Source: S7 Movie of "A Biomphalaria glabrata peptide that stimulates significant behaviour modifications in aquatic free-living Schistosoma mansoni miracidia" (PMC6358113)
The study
The authors look for molecules released by the freshwater snail Biomphalaria glabrata that might affect miracidia, the free-swimming larvae of the blood fluke Schistosoma mansoni that infect this snail. They fractionate snail-conditioned water, identify peptides in it, and test synthetic versions on miracidia.

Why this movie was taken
It belongs to a dilution series of one synthetic 13-residue peptide, P12, here at 0.742 µM (label in frame), ten-fold below the highest concentration filmed. About 30 miracidia (Puerto Rican strain, about 2 h after hatching) swim in spring water in a Petri dish; 2 µl of test solution is added to the centre, the region filmed. Single panel, inverted microscope, no fluorescent marker. The field is stated as 2.5 × 1.875 mm. The camera records 25 frames per second and the movie is labelled 4x speed; no clock is printed. The protocol films 1 min before and 1 min after addition; the caption says after addition, but the exact start is not given. The large dark blurred shape is probably the pipette tip shadow.

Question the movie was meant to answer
Does the swimming of miracidia (speed, turning, path shape, number in view) change or not after P12 is added at this concentration?

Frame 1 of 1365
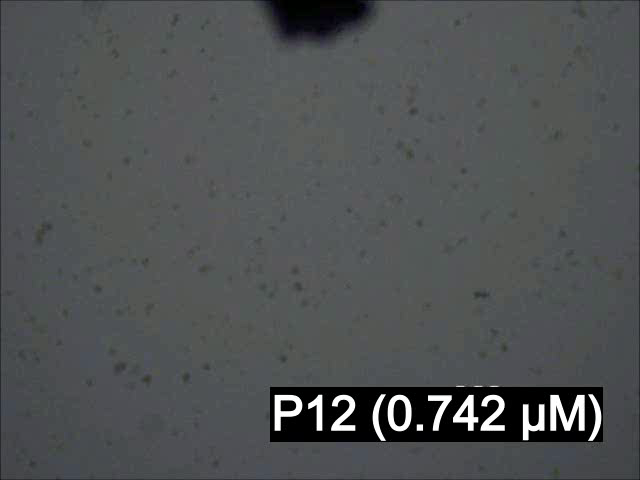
The system is a host-seeking larva in water that may carry a chemical cue from its host. A *Schistosoma mansoni* miracidium swims by beating the cilia on its epidermal plates, while body-wall muscles bend it into turns. It does not feed, so stored glycogen gives it only hours to find a snail. Sensory endings, many of them around the anterior papilla, report to a central ganglion. In other work, freshly hatched miracidia swim at about 2.2–2.4 mm/s (PMC3040701), and snail-conditioned water slows them, makes them turn more and keeps them in view longer (PMC9589101). The test is whether P12 alone, spreading from a small drop at 0.742 µM, changes speed, turning or the number of larvae that stay; which receptor might detect it is not addressed here.

At this moment no miracidium can be identified with confidence. A larva about 150 µm long should span about one-seventeenth of the stated field width, and the scattered specks are much smaller, so most are probably debris; only movement can settle this. An almost empty field is plausible with about 30 larvae across a whole dish. The dark blurred shape at the field's edge could be the pipette tip or a fixed mark on the dish. One still view cannot tell, so whether peptide has been released is unknown and this frame is not yet a secure baseline.

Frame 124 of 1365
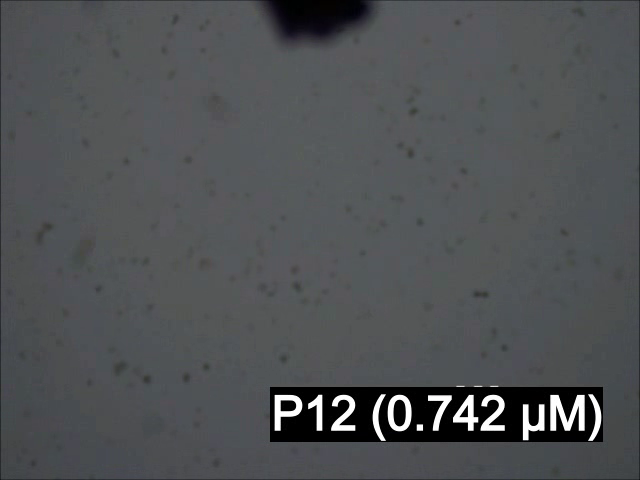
Miracidia are now recognisable as fast, straight swimmers that cross this small volume without settling. Pale, elongated bodies about 100–130 µm long, near the expected larval size, appear one or two at a time, and the field often stands empty between visits. Two are present now, both blurred, while some earlier ones were sharp, so the larvae probably swim at different depths. The specks have kept their places, which supports the earlier reading that they are debris resting on the dish.

Several crossings can be followed over two or three closely spaced looks. One larva covers two successive steps of about 1.0 mm per three frames on nearly one line; another pair of looks gives 1.0 mm, and a sharper larva covers about 0.5 mm. If the file plays at 25 frames per second and the fourfold label holds, that is roughly 1–2 mm/s, close to the 2.2–2.4 mm/s reported for untreated larvae (PMC3040701). Cilia therefore drive ordinary cruising here, with little turning seen. Nothing yet shows larvae being retained, although this is only a handful of tracks, partly out of focus.

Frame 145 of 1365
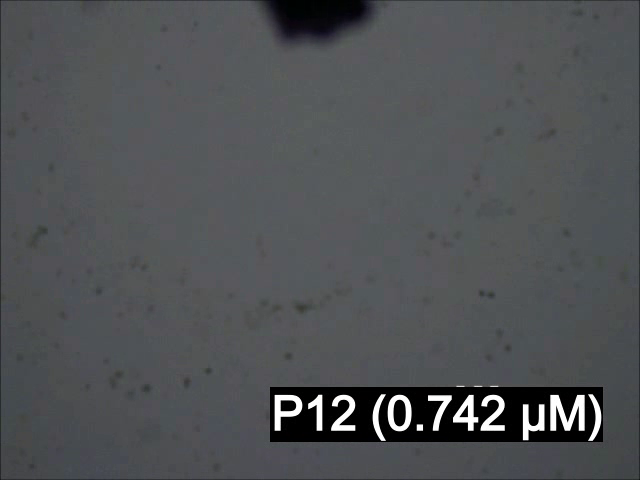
P12 has very probably just been delivered, so the miracidia now move through water that is both chemically and mechanically altered. A pipette-like shadow swept in, hovered near the middle of the field and withdrew, and the debris there was then found pushed into an arc around a cleared centre. This outward flow fits a small drop being expelled. Diffusion alone would take many minutes to carry a 13-residue peptide a millimetre, so this flow probably does most of the early spreading, leaving local doses uneven and unknown.

The dark shape at the edge stayed put throughout, so it is not this pipette and is probably a fixed mark. The frames before the shadow therefore serve as a short pre-addition baseline of fast, straight crossings.

The two earlier larvae are gone, and none can be identified at this moment; a faint smudge near the arc holds its place among the specks and is probably debris. An empty view shows neither attraction nor avoidance. Flow and shading could themselves alter swimming, so a P12 effect must outlast this disturbance.

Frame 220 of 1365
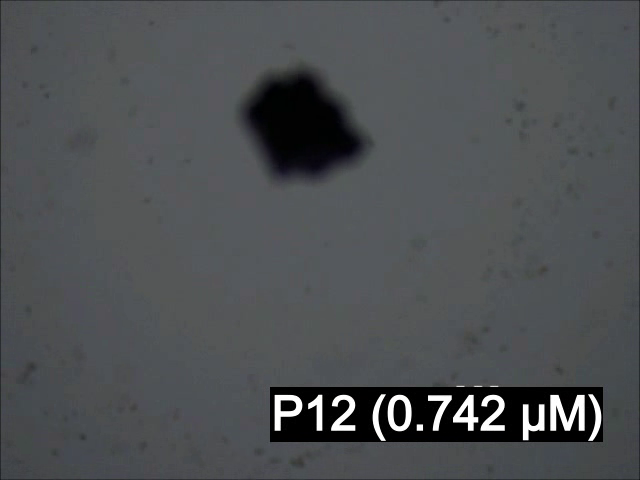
The miracidia still cruise fast and straight after the probable delivery, and none has gathered around the delivery site. One slender larva about 100–130 µm long enters at the rim of the cleared area, crosses the field on a nearly straight line and leaves. It covers two equal steps of about 0.58 mm per three frames, within the lower part of the range seen before delivery, so neither the jolt nor any peptide it has met has visibly stopped its cilia or made it turn. If P12 makes larvae turn back, slower, curved or repeated visits should follow; none is visible yet.

The debris arc creeps by only a few tens of micrometres before the view shifts, so the strong outward flow has ended and a weak residual flow is dying away. Slower mixing and diffusion probably now set the larvae's exposure. The dark shape and debris then move together, so the dish or stage was moved and the shape is probably a mark on the dish. Counts before and after this shift sample different areas.

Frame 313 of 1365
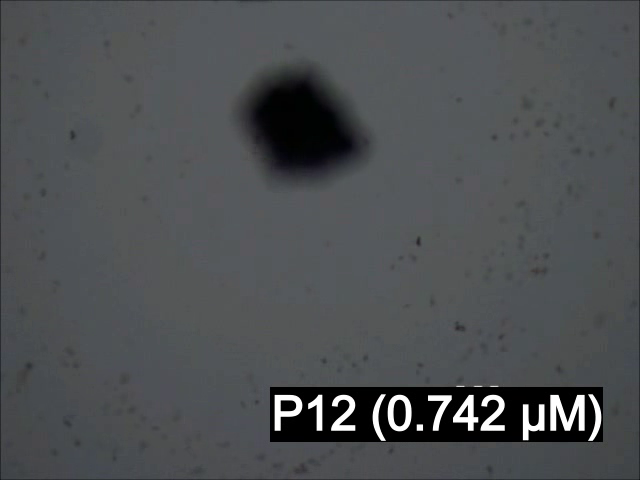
Miracidia have begun to slow and turn near the delivery site. One to three are now in view at almost every look until the focus changes, against long empty spells before. A first larva passes beside the dark mark at about 0.5 mm per three frames, bends through roughly a right angle and slows to about 0.3 mm. A second, near the field's edge, swings back on itself in a loop of about 0.2 mm. A third meanders down one side at only 0.17–0.2 mm per three frames, about a fifth of the fastest steps before delivery, and a fourth circles close to the mark.

Reduced forward speed with curved paths is what a larva would do if a cue told it to search locally: ciliary thrust falls while body-wall muscles steer. P12 could be driving it. The slow swimmers may also lie nearer the dish bottom, where drag is greater, and the earlier shift sampled another patch.

The plane of focus then moves toward the debris, and no larva is seen for the last looks. Larvae swimming at other depths may be harder to see, so this emptiness does not show that they left or avoided P12.

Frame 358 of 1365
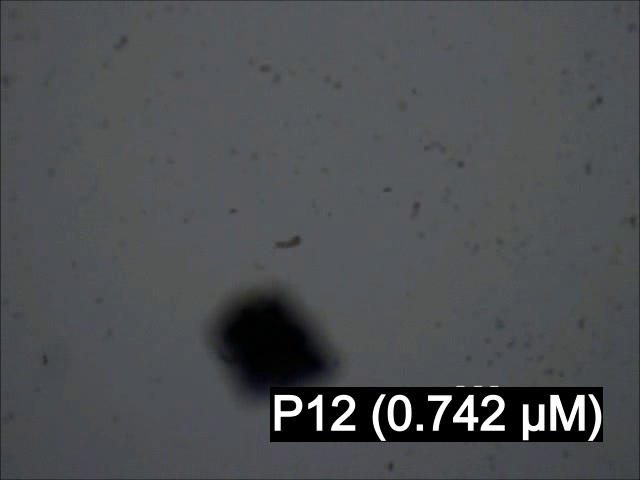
A miracidium is now bending and steering around the delivery site rather than crossing it. A larva approaches below the dark mark at about 0.25 mm per three frames, curving upward. Very probably the same animal, hidden for two looks, is next seen above the mark's far shoulder, curls into a tight C beside it, then opens out and heads across just above it at about 0.2 mm per three frames. Its heading swings by at least a right angle around the curl. Since cilia provide the thrust, the C probably means that body-wall muscles shorten on one side to turn the animal, and the slower pace lets it turn in a small space.

With the loops in the previous interval, this shows individual larvae turning near the mark, as P12 might cause. Untreated miracidia also turn, but the few that could be followed before delivery ran straight and several times faster.

The dish or stage is moved repeatedly, possibly to follow larvae, which would inflate the count. The sharp outlines suggest these larvae swim near the debris plane, and their prompt reappearance shows that the earlier empty view was not a lasting departure.

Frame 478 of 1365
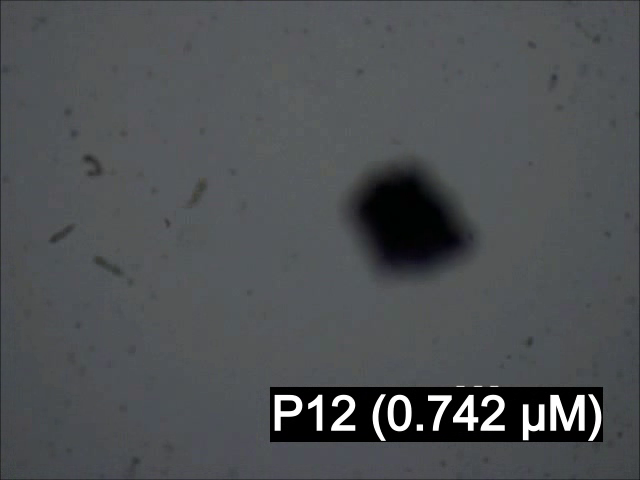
Miracidia loop around the delivery site, and one then stops travelling almost entirely. The bent larva carries on in a half-circle over the mark and down past it; a second makes a loop about 0.2 mm across to one side; a later one turns through most of a circle about 0.6 mm wide. All move at only about 0.15–0.2 mm per three frames, with bodies often curved along the path, so steering muscles and slow ciliary thrust act together. In a view that then held still, these loops show animals coming back on themselves, which stage movement cannot explain.

Later a curled larva stays within about 0.1 mm of one place to one side of the mark, changing from S to C to hook. Three straighter ones come close, one brushing it in passing, so four now lie within about 0.6 mm. The view moved shortly before, so the jump in number does not time a response.

Tight turning and a local group are what P12 would produce if it made larvae linger near the source. Social contact or uneven peptide could also gather them. Sharp outlines put all four near one depth, and whether they stay is the next test.

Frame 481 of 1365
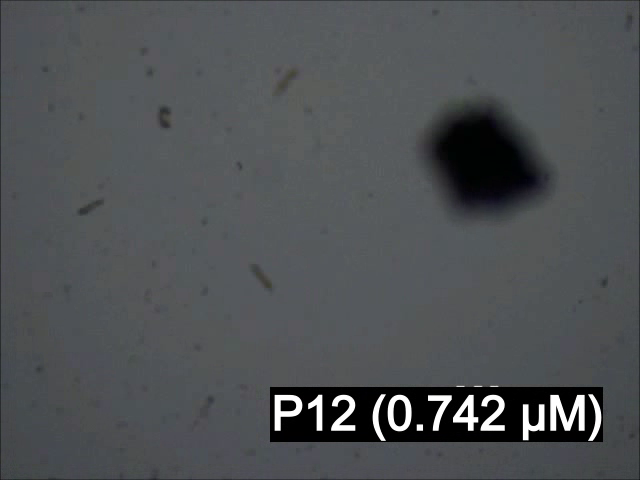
The miracidia are in two states at once: three cruise apart while a fourth stays curled nearly in place. Measured against the debris, which shifted together with the dish mark, each nearly straight larva has probably moved along its own body axis, two by about 0.2 mm and one by about 0.4 mm. They head in different directions, so their own ciliary thrust explains this better than a current. The curled larva moved only about 0.05 mm and remains a tight C, probably with one side's body-wall muscle contracted so that thrust turns it rather than carrying it forward. This strengthens the idea of one animal turning on the spot.

The group has widened from about 0.6 to 0.9 mm, which weakens any reading that contact or a shared target holds it together. One tight turner among straight swimmers could mean uneven P12 exposure or ordinary variation. Speeds remain uncertain because the true time per frame is unclear.

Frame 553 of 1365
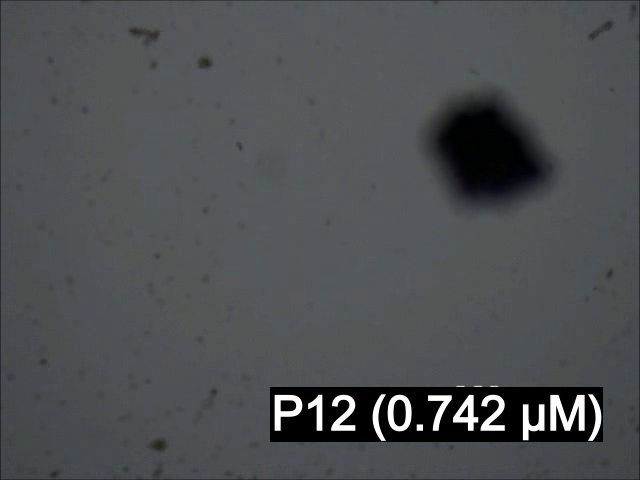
Two swimming modes now coexist steadily. One miracidium works its way slowly to a resting place while others cross. The bent body, present at every look, changes from a tight C to hooks, an S-like bend and a C again, and creeps only about 0.3 mm relative to the debris over the whole interval. Near the end one of its ends comes to lie at a speck that was there before it arrived; the rest of the body then swings about that spot. Its changing bends mean its body-wall muscles are contracting actively, so it is not simply an inert, curled larva. P12 could cause such sustained local turning and arrest, but probing or catching on debris, or injury, remain alternatives.

The view then holds still, and larvae rise from one to about four, so a new framing cannot explain this increase, though chance arrivals could. One makes a U-turn beside the mark at about 0.15 mm per three frames, while another runs straight past at about 0.43 mm, so slowing is not universal. Compact, rounded bodies appear, two at the end; they are probably larvae contracted or seen end-on while swimming vertically. Retention is at most partial.

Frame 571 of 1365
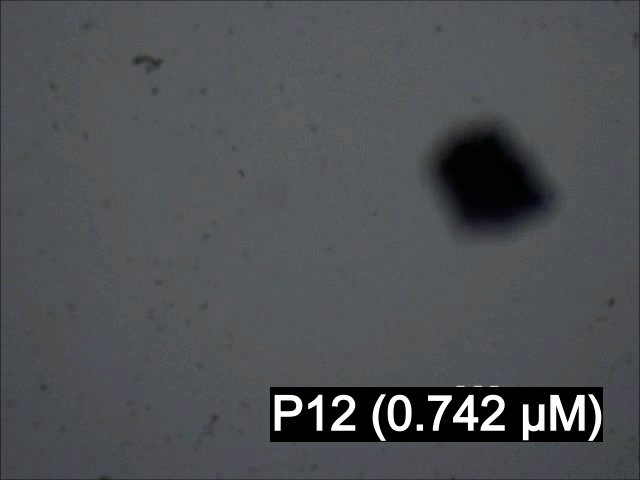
Free miracidia are steering while they swim, but the bent one has stopped travelling. Relative to the mark and debris, the bent larva stays within about 25 µm of one place throughout and still flexes slightly. Turning in place would probably move it more, so something may be holding it: attachment to the bottom or a speck, exploratory probing or injury, with or without P12.

The rounded larva near it stretches out at the next look, as does the one below. This fits a brief contraction or a tilt into the plane of view. The nearer one then swims about 0.15 mm between looks, slows to less than half of that while swinging through roughly a right angle, and regains its pace, probably steering with its body-wall muscles. A straight larva beside the mark curves about 45° without clear slowing.

The right-angle turn falls just as the field brightens sharply for a few looks. If the lamp, and not the camera, changed, a reaction to light is as good an explanation as P12, because miracidia sense light. The count falls from four to one, partly because the view moves, so it does not show avoidance.

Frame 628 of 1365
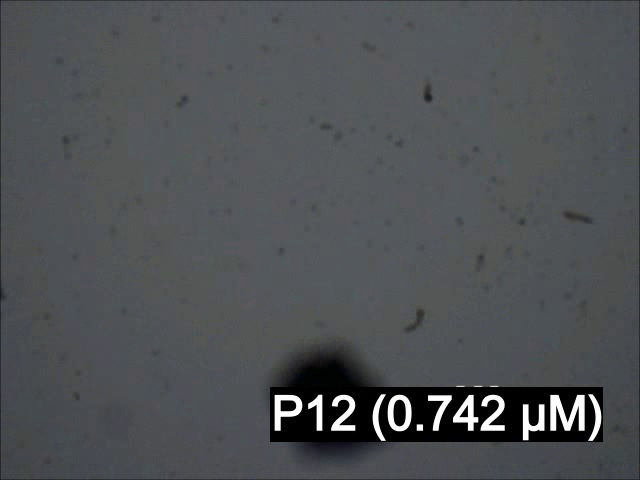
Miracidia are still arriving near the dish mark and steering freely, while the held larva stays put. It keeps its place relative to the mark, within about 30 µm, before the view moves away. When the mark returns, a bent body of the same form lies at the same spot, in full view, with one end still at the same point. Holding that outlasts the gap favours attachment, probing or injury over turning in place.

Farther off, a bent larva is followed by a straight one about 0.2 mm away relative to the debris, aligned with the path between them. This is probably one animal relaxing its body-wall muscles and resuming ciliary cruising.

At the end, three larvae are clear: one straight, one curved about 0.45 mm from the mark, and one with a rounded, dark end, perhaps contracted or tilted. The curved larva's spot was empty earlier, so it has newly arrived there. The others lie in newly viewed water, so the higher count does not show attraction to P12.

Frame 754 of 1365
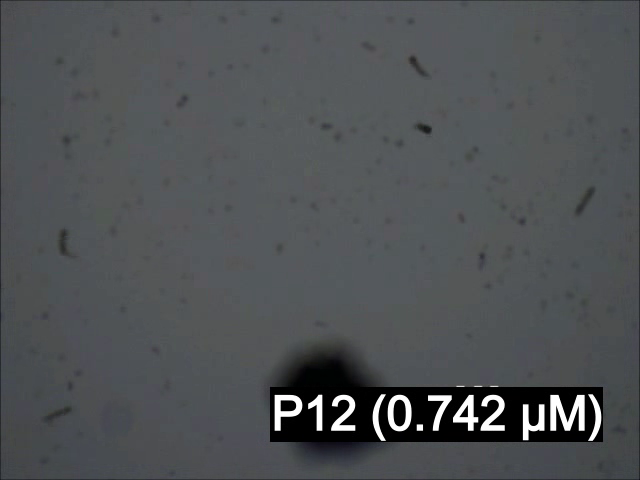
Lingering is now the main behaviour here: three miracidia are held by one end while others come and go in a view that does not move. In the straight larva one end stays within about 15 µm while the other swings through roughly 105°, quickly at first and then slowly. Two others behave alike: one end of each stays within about 10–20 µm over most of the interval while the free end roams. The separation of their bodies grows from about 0.1 to 0.25 mm, so they are not stuck together. At times each shrinks to a compact dark dot about as wide as a larva and lengthens again, so the body has probably tipped end-on about its fixed end. This favours tilt over contraction for the rounded bodies noted earlier.

A fixed end with a swinging body means the animal is attached or pressing there while cilia and muscles still work. It may be probing the bottom with its anterior papilla, though which end is fixed cannot be seen. Several larvae doing this makes an isolated injury less likely. The count rises from three to five without reframing, the best sign of local retention so far. P12 could promote it, but sticking and fatigue remain possible.

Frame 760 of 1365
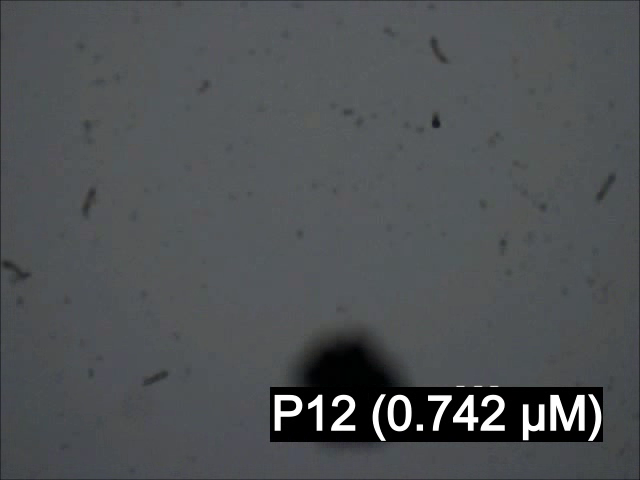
Holding and cruising continue side by side: several miracidia stay put while two move on. After correcting for a dish or stage shift using the debris, the straight larva, the earlier pivoter, is fixed to within about 10 µm at an unchanged angle, so its pivot has paused. The upper bent larva also holds its place while its hook eases into a gentle curve, probably as one side's body-wall muscle relaxes. The compact one below it moves only about 45 µm but swings its dark end through roughly a right angle, still foreshortened by tilt.

Meanwhile a larva cruises about 0.3 mm along its own axis, and the hooked larva straightens while moving about 0.1 mm. Different displacements in the same water point to individual control or attachment rather than a current or general paralysis. If P12 promotes holding, its effect is uneven.

A sixth, bent larva comes back into view at the very spot, relative to the mark, where the first held larva was left. It is very probably that same animal, still attached, so it is no recruit; its hold has now outlasted two spells out of view.

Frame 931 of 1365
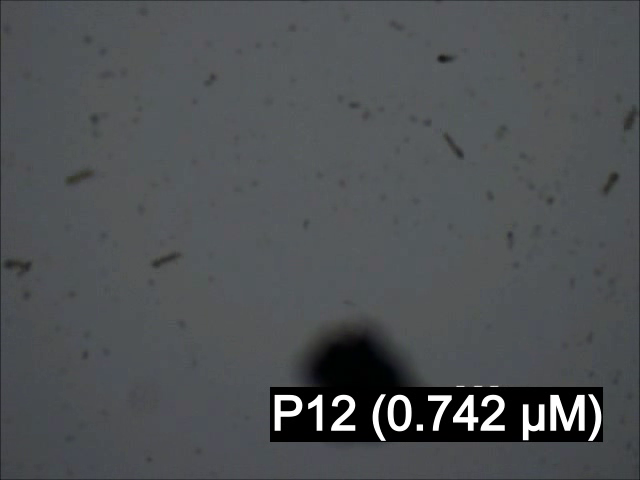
The water near the delivery site now holds a standing population, six or seven miracidia at most looks in an almost motionless view, against none to two before delivery. Many are tethered by one end. On the left, a larva swings about its fixed end, lets go, creeps about 0.37 mm at only some 0.1 mm per four to twelve frames, then is held again: one end stays within about 25 µm while the body sweeps a full circle in roughly 85 frames. The first held larva keeps its old spot and flexes. On the right, a newcomer settles beside an earlier pivoter.

Holding is reversible. The compact larva beneath the upper one stretches out, swings up to lie against its neighbour for a few looks, then swims off across more than 1 mm at about 0.13 mm per three frames. The neighbour stays and repeatedly shortens to a dark dot, probably tipping end-on.

Release followed by active swimming weakens injury or permanent sticking as a general cause. A body driven round a fixed point means its cilia still push. Arrest with reorientation fits P12-promoted searching, but surface probing and fatigue remain possible without a control.

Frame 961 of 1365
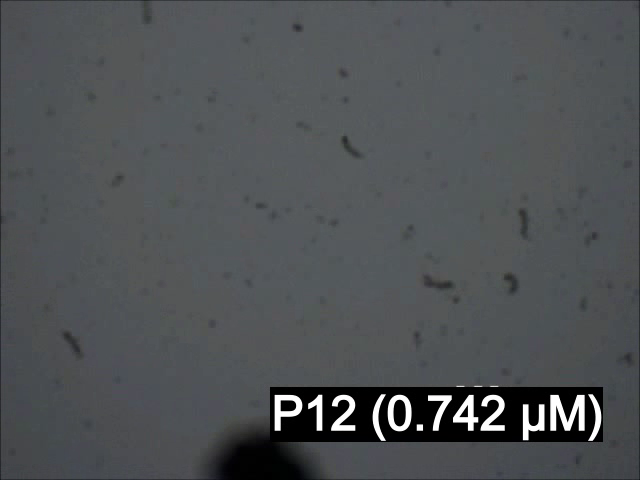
A miracidium now visibly switches from cruising to holding, adding to the larvae that linger. The straight larva below the upper held one covers about 0.25 mm between two looks, slows sharply, then stays within about 30 µm while its body swings round. It has probably caught or begun probing the bottom; debris specks lie close by.

Holding remains active in its neighbours. The upper larva lengthens from a dark dot into a curved body, supporting end-on tilt, and one right-hand larva curls, straightens and curls again. The left one continues to turn about the same fixed end, so its centre shifts by only about 65 µm while its body swings roughly 80°. The bent body at the left edge is the first held larva, still at the spot it has occupied since well before; it has crept there, flexed and changed its bend since, so it is alive and not debris, although it changes little in these looks.

Another larva cruises 0.2 mm and leaves, so arrest is not universal. P12 could promote it, but the final larva at the upper edge lies in newly exposed water and shows no recruitment.

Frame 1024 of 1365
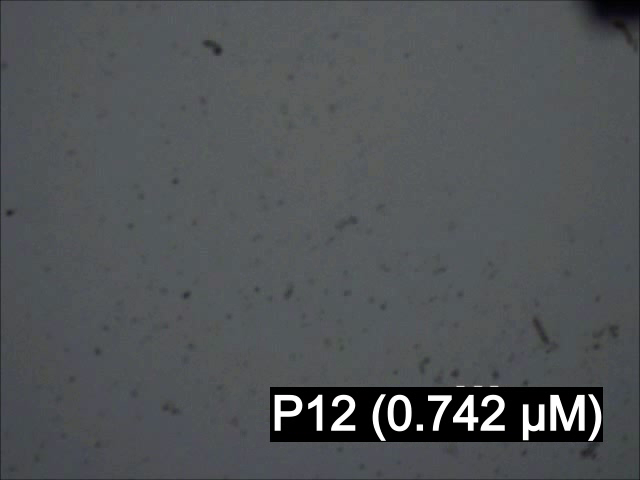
The miracidia are unevenly spread: several occupy water near the dish mark, while none can be identified with confidence in most of the water farther away. The dish or stage carries the lingering group out of view and then sweeps as far as a curved boundary, probably the edge of the water, and successive views show little beyond debris and a few faint fibres. When the view returns toward the mark, four likely larvae appear together, and at the next look, with the mark central, about four more positions around it are occupied. One is the first held larva, bent and at its old spot, so its hold survived the excursion. Farther on, three likely larvae lie on another side: one bent and one straight, each over 1 mm away, and one at the mark's edge.

With about 30 larvae in a dish, six or seven in one view is a large share, so this patchiness fits local retention, which P12 could produce by promoting turning or holding. But the sweep is brief, some views hold few sharp specks, so larvae could be missed, and no equivalent survey before addition is available.

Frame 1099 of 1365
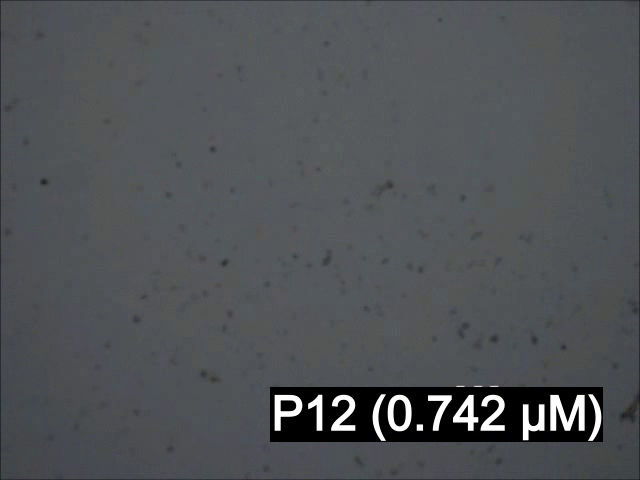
The miracidia outside the lingering group are still mobile. Two likely larvae seen at the last look, one bent and one straight, have gone from water that is now back in view. The debris pattern matches after a shift of only about 0.2 mm, which puts both vacated spots inside the field, and the specks are clear enough that larvae at that depth should show. The debris stayed while the bodies left, so they were most probably larvae that swam away under ciliary thrust, or moved to another depth. Any retention by P12 is therefore partial or brief here.

Between these looks, the dish or stage swept out again to the curved boundary that is probably the water's edge, and through water where no larva can be identified with confidence. One dark, straight rod is about 0.26 mm long and too long and uniform to be a miracidium. This supports the patchy spread noted before, though blurred views could hide larvae. The dish mark lies outside the field, so the lingering group is not seen in this interval.

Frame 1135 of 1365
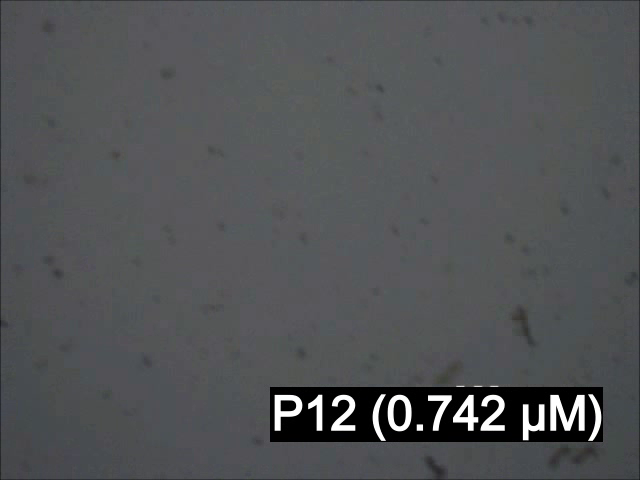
The miracidia are still concentrated in the water around the dish mark, mostly more than a millimetre from it. As the view sweeps there and back, about nine probable larvae appear on both sides, a large share of the roughly 30 in the dish. The first held larva is still at its spot, and a second has joined it there since it was last seen, so that the two bodies form a V with its point at the old holding place.

On the other side, where the upper larva was held earlier, two neighbours first lie about 0.15 mm apart; one then shifts roughly 0.1 mm, and they too form a V that persists. Two pairs meeting at places already in use suggests that something fixed there, perhaps debris, a surface patch or the first larva itself, holds newcomers. Another larva stays within about 60 µm while bending and straightening. Straight bodies also appear in changing places, so some larvae probably still cruise.

Patchy lingering fits P12 promoting arrest or turning, but surface probing, fatigue or contact remain possible. The field brightens strongly twice during these sweeps, so any change in movement at those moments could be a light response.

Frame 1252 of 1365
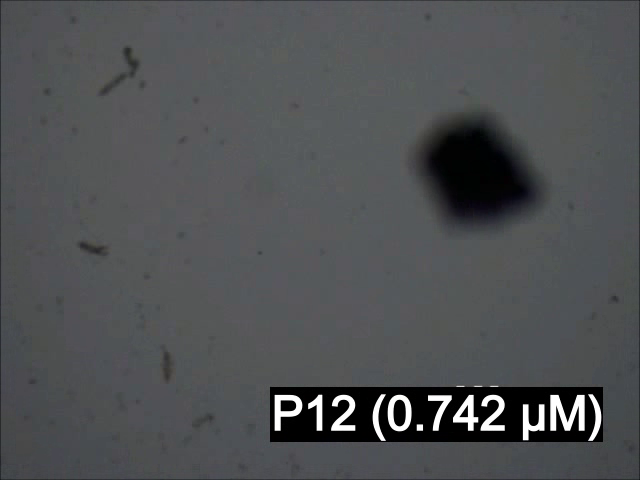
The lingering miracidia remain largely anchored while a few neighbours keep moving. Measured against the mark, at least four bodies reappear within about 60 µm of their places before the view slides on. One of them swings through at least 60° without leaving, so muscle or cilia still reorient it. Another barely changes posture, so sticking or exhaustion is plausible there.

Both V-shaped pairs persist with their points in place. The limbs of one total about 0.27 mm, too long for one larva, and each can shorten to a dot on its own and lengthen again, so it is two larvae, each tipping about an end held at nearly the same spot. The point of that V is where a single larva was held long before, so pairing is probably a by-product of a shared holding site, not mating-like or social clumping, though contact may add to it.

Two bodies inside this group leave their spots, and a straight larva appears about 0.7 mm from the mark, then is gone. Two others now occupy spots that were empty earlier. The held larvae form a loose arc about 1.2–1.6 mm from the mark, leaving its immediate surroundings nearly empty. P12 could promote this arrest, but debris or bottom contact could too.

